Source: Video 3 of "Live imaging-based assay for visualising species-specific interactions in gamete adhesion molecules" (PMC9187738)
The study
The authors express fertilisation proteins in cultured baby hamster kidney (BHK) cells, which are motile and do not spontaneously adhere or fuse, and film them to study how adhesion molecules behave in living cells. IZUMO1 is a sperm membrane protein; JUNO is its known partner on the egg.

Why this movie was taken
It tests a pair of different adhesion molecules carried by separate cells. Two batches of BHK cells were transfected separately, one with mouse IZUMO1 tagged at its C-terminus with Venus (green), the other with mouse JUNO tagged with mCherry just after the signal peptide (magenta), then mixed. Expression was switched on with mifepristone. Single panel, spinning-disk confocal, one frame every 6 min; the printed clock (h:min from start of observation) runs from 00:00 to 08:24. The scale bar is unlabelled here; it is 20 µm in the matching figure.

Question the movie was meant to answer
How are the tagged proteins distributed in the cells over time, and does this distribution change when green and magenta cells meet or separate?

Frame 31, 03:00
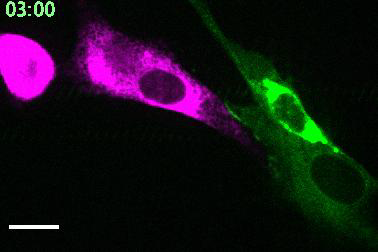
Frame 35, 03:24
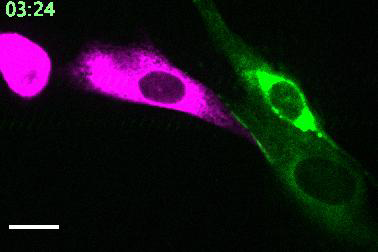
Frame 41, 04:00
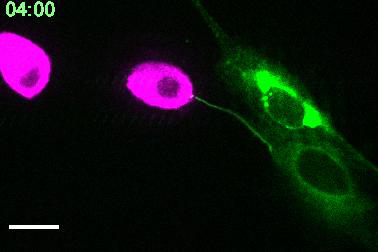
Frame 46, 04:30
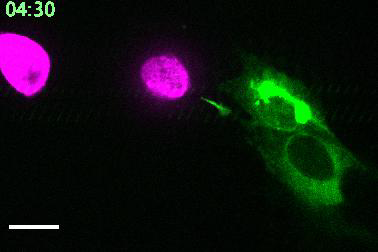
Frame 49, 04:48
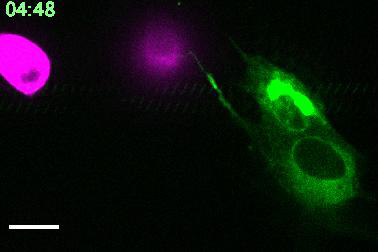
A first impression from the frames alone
JUNO signal seems to leave the shared seam as it becomes an IZUMO1-rich thread. Frames: at 03:36-03:48 the upper and middle seam carries both markers in close-up; at 04:00 the thread that partly follows the same line shows almost only IZUMO1, with a tiny co-labelled spot at the JUNO end. Inference: JUNO may be left behind, dragged back by the retracting cell, shed as a GPI-anchored protein, or diluted below detection, so IZUMO1 enrichment would outlast partner enrichment. Established: GPI-anchored and transmembrane proteins differ in cytoskeletal coupling and shedding. Caveat: JUNO cytoplasm overlapping the seam before 04:00 could create the apparent co-labelling.

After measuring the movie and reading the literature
JUNO's departure from the thread is not shown
In the single separation filmed, a thread bright in the sperm protein IZUMO1 replaces the seam between two cells, but the apparent loss of its egg partner JUNO is not demonstrated: much of the magenta beside the seam was the JUNO cell's body, and video compression hides how much JUNO is on the thread.

The key test cannot be completed: this compressed movie cannot give the true JUNO content of a dim, thin thread. There is also only one separation event here, so nothing below is a general claim.

When the JUNO cell rounds between 03:54 and 04:00, its seam with the weak IZUMO1 cell gives way to a long thread bright in IZUMO1. That is real, 1 of 1 event. A green spot then lies on the JUNO cell, resembling the translocation the paper reports.

The claimed departure of JUNO is not shown. Where the reader saw both markers in the upper and middle seam, 5 of 5 frames lack a clear JUNO ridge along the IZUMO1 line (ratio -0.08 to 0.08; highest upper limit 0.20). The magenta is the edge of the adjoining JUNO cell, which matches the reader's own caveat. The distal seam has a small signal, 0.14-0.29, beside a tapering JUNO process. The thread reads 0.18-0.35 in 8 of 8 segments.

That last comparison must not be read as proof that JUNO stayed. Half-resolution colour adds false magenta, and simulation shows it grows as a line dims. The thread is dimmer than the distal seam, so the bias favours my reading. A wider integral points the opposite way, falling from 0.22-0.25 to 0.10-0.13, although it includes the JUNO process beside the seam.

Other movies give mixed evidence. I withdraw my first Video 4 values for frames 39-41, where the lines had lost their colour. With one estimator throughout, a later Video 4 thread carries JUNO above green-only controls in one measured strand at frame 54 and one segment each at frames 56 and 57. JUNO can thus be seen on such a thread. Its ratio also falls, from 1.26 to 0.55-0.59 and then 0.25/0.65, as it lengthens, which could be real loss or less overlap with the JUNO cell. Video 5's streak falls from 0.48 to 0.25-0.29 without a control.

The paper's Fig. 2 presents this pair as IZUMO1 accumulation and plots no JUNO; Figs 3, 4, S3 and S10 do not describe thread composition. Inoue et al. 2015 already report JUNO exclusion with IZUMO1 retained at egg contacts.

I judge cell-body overlap plus display effects about 70% likely, true JUNO loss about 12%, and an unrelated IZUMO1 protrusion about 18%; these weights are inference. Cause, membrane ownership and JUNO's fate remain untested. Raw two-channel stacks would decide.

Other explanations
1. JUNO truly leaves while IZUMO1 stays, about 12%. For: halved wide integral, falling ratio in 1 Video 4 thread and from 0.48 to 0.25-0.29 in the Video 5 streak, published JUNO exclusion at egg contacts. Against: no seam-specific JUNO was resolved in the upper/middle seam; no fall in narrow-line ratio, though that test is biased; brightness and neighbouring cells confound the other movies. 2. The thread is a different structure from the seam, such as an IZUMO1-cell protrusion that never carried JUNO, about 18%. For: it only partly follows the old seam line; its magenta overlaps the codec floor. Against: it appears within one frame interval and ends at a co-labelled spot on the JUNO cell. 3. Bleaching is not a likely cause: the JUNO cell stays saturated. Focus: the rounded cell blurs later but the thread is sharp at frames 41-43. Retained JUNO on the thread is compatible with the best explanation but is not shown.

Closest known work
PMC9187738 (source; opened): same movie; IZUMO1 accumulation with or without visible JUNO, and translocation; no thread composition. PMC4660202 (passages opened), Inoue 2015, nearest other paper: IZUMO1 stays and JUNO is excluded at contacts of IZUMO1 COS-7 cells with eggs; same direction, but a maintained egg contact, not a thread at separation. PMC9671554 (passages opened): cites that exclusion and uses IZUMO1-Venus BHK cells for fusion. PMC12381214 (only abstract opening seen): IZUMO1-JUNO bond withstands up to 600 pN. What is left as new: only an undescribed IZUMO1-bright thread in one event; no JUNO-loss result.

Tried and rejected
Raw red on the thread (about 32) as proof of retained JUNO: rejected, codec false red. The first Video 4 ratios used a different, simpler estimator, and its 0.85-0.97 at frames 39-41 came from lines that had lost colour; withdrawn. Rerun with the same block estimator: green-only process 0.03-0.12 in 7 frames at peak 33-75, but 0.21-0.26 in 2 frames at peak 24-27. Video 4 thread values clearly above matched floor: frame 54 (1.26), one frame 56 segment (0.59, peak 36) and one frame 57 segment (0.65, peak 27); the other frame 57 segment (0.25, peak 19) is at the floor. Two Video 5 seam traces had unusable confidence intervals. Many main-movie process traces lost the ridge.

